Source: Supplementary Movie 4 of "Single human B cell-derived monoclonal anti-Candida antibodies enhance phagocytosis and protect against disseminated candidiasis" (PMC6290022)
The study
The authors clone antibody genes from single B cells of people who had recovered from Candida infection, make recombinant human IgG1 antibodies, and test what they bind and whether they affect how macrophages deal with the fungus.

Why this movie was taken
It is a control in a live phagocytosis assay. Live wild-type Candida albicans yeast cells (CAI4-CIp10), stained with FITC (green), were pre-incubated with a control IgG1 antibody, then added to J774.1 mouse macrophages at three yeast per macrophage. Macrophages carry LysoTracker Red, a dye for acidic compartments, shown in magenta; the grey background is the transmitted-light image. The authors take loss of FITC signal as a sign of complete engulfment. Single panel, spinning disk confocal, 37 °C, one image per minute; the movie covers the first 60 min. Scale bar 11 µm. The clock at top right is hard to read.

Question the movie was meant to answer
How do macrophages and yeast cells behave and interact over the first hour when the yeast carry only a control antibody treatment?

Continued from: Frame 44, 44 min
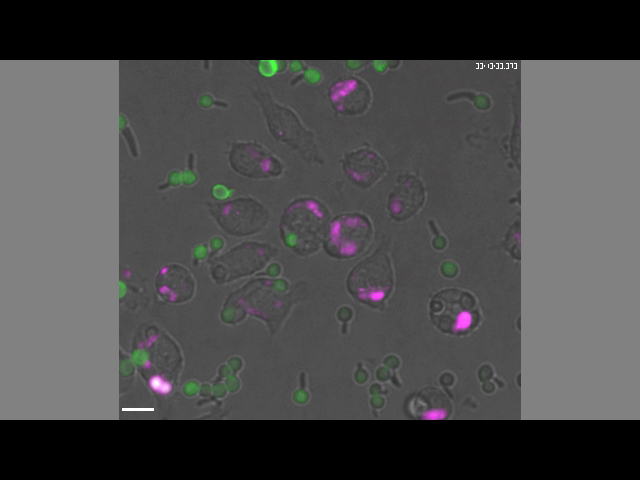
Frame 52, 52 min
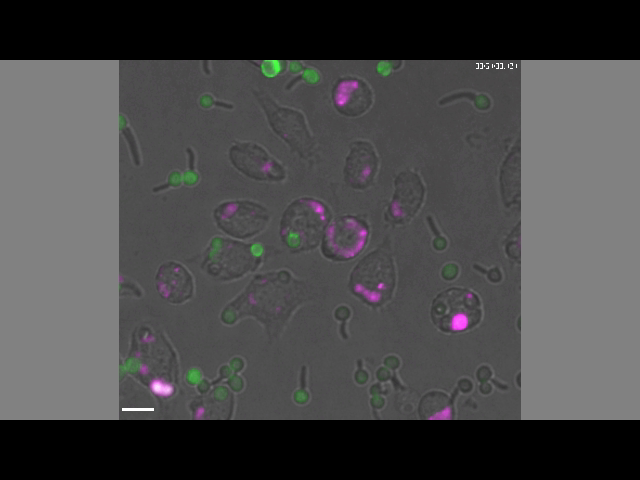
The macrophages have probably completed two more uptakes, one fast enough to follow the lysosomes. The cell above the macrophage left of centre drew the brightly rimmed budding yeast from its edge onto its body by 47 min; the FITC was faint at 48 and gone at 49. A LysoTracker patch had faced this yeast while it was only bound, broke up as the yeast came in, and re-formed at that end by 51 min, suggesting acidic vesicles collect within minutes of acidification. The lower macrophage's upper yeast faded more gradually, from about 47 min, leaving a nearly colourless outline in the cell, while the yeast at its other end stays labelled.

The macrophage left of centre, already carrying a phagosome, now engages labelled yeast at both ends. Of the two at its phagosome end, one bears a germ tube; they have dimmed only since 51 min, too recently to call.

In the rounded right-hand macrophage, an old phagosome flickered. LysoTracker briefly filled one colourless yeast at 45–46 min, then FITC appeared in it at 47–51 min and is now nearly gone. It lies where that cell has kept its first meal, not the one quenched by 43 min. A transient pH rise would explain this: in other macrophages, phagosomes holding Candida hyphae leak and reseal (PMC6134096). No tube is visible here, and a change of focus could contribute.

The left central cell's yeast remains unquenched, and the longest clear free germ tubes gained roughly 2.5 µm.

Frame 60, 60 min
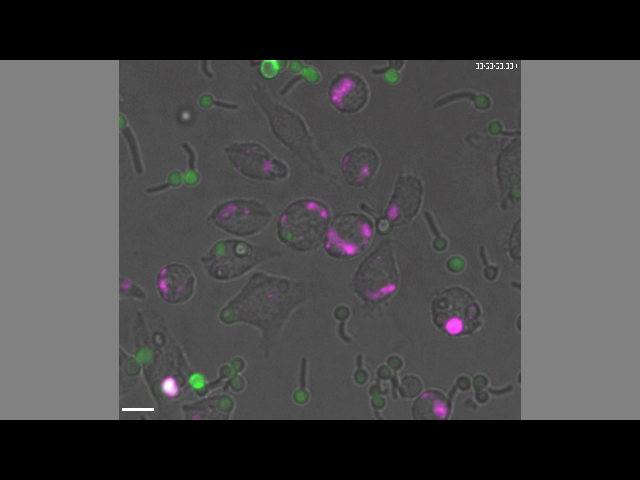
Several slow encounters are probably resolving into uptake as the hour ends. In the macrophage left of centre, the tube-bearing yeast at the phagosome end lost its FITC within about a minute, between 53 and 54 min, and has not recovered, while its neighbour stays labelled but dimmer. A yeast with a germ tube can therefore probably still be taken in. The brightly rimmed yeast at the cell's other end kept its FITC to 57 min, then moved inward and faded to a trace, which fits sealing and acidification in a macrophage that had already fed. Its outline has turned bright-centred and dark-edged, as out-of-focus yeast do, so the last part of that loss is less certain.

The left central cell's yeast, labelled through most of the hour, fell steeply between 54 and 57 min, far beyond the slow fading of free yeast, and has stayed faint. It is probably acidifying at last, although a partial flicker back now and the recovery after 39 min make defocus possible. A few small LysoTracker puncta flank it, without a ring.

Free germ tubes gained roughly another 2 µm, and a pale, tube-bearing yeast has just arrived between two macrophages, too recently to judge. Under the control antibody, then, uptake continues but varies widely in speed, leaving many yeast time to become hyphae.

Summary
J774.1 macrophages catch *Candida* yeast in steps: they probe, bind, wrap, seal and acidify, and gather lysosomes. Early on, processes extended and retracted, and many contacts failed (3–8 min). Two yeast probably lost FITC by 2 min, but most productive uptake came later. One macrophage held a bright yeast at its edge for about ten minutes, then wrapped and quenched it in about three (13–16 min), so starting the cup was probably the slow step. Further likely uptakes followed at 13, 17–19, 25–30, 43 and 47–57 min. Appetite was uneven: one macrophage that crept away to the right from beside the central pair probably took six yeast (2, 13, two at 19, 29 and 43 min). LysoTracker order varied. It collected minutes after FITC loss in several cells, but at three contacts it already faced the bound, still-bright yeast, then strengthened or re-formed after quenching.

Meanwhile, free yeast budded and then germinated. An unlabelled knob was visible on one by 12 min and tubes on several by 27 min. Tubes grew roughly 0.2–0.3 µm per minute, and the longest clear ones reached about 9–11 µm, two to three yeast diameters, by 60 min. The system became a race between uptake and hyphal growth.

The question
Partly. With control IgG1, macrophages still bind, engulf and probably acidify live yeast, but unevenly. Contact may fail within a minute (4–5 min), lead to quenching within minutes (11–13, 47–49 min), or persist for about 45 min before fading (left central cell, 8–57 min). For comparison, J774.1 cells in other work engulfed this strain in 6.7 min on average, 95% within 15 min (PMC3305454). By 60 min, many yeast remain outside and bear germ tubes. The behaviour is clear, but a rate is not: yeast move between frames, focus alters FITC, free yeast slowly lost a quarter to two-fifths of their FITC between 23 and 60 min, and some free yeast are nearly colourless. Sudden loss with an outline kept inside a macrophage is therefore the safest sign. FITC loss probably reports acidification, so a sealed but neutral phagosome would be missed. The movie alone cannot show how a Candida-specific antibody changes uptake, or whether the control IgG is inert.

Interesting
One intensely labelled, two-lobed body at the lower-left macrophage gained LysoTracker between about 12 and 16 min, while its FITC stayed saturated, and is LysoTracker-dominated by 60 min. It may be a dead yeast: in other macrophages the dye penetrates dead but not live *Candida* (PMC4324242). Its steady FITC makes bleed-through alone unlikely. Confidence is low to moderate; a viability dye and single-dye controls would test this.

In the right-hand macrophage, LysoTracker briefly filled a long-quenched yeast (45–46 min), then FITC returned to it at 47–51 min and faded. A transient leak and resealing of the phagosome is possible, as reported for phagosomes with growing hyphae (PMC6134096), but no tube is visible and focus may contribute. Confidence is low. Faster imaging with a ratiometric pH dye would help.

Most engulfed yeast look round, while free yeast carry long tubes. The phagosome may delay filamentation, or tubed yeast may be eaten less readily; yet a tube-bearing yeast was probably quenched at 53–54 min, and the lower macrophage spread over another tube while its mother kept FITC. Z-stacks and longer tracking would separate these.

The left central cell's yeast resisted quenching for most of its contact. It could have been surface-bound, in an open cup, or in a sealed phagosome kept neutral by the fungus. An outside-only anti-Candida stain with a ratiometric pH dye would tell.

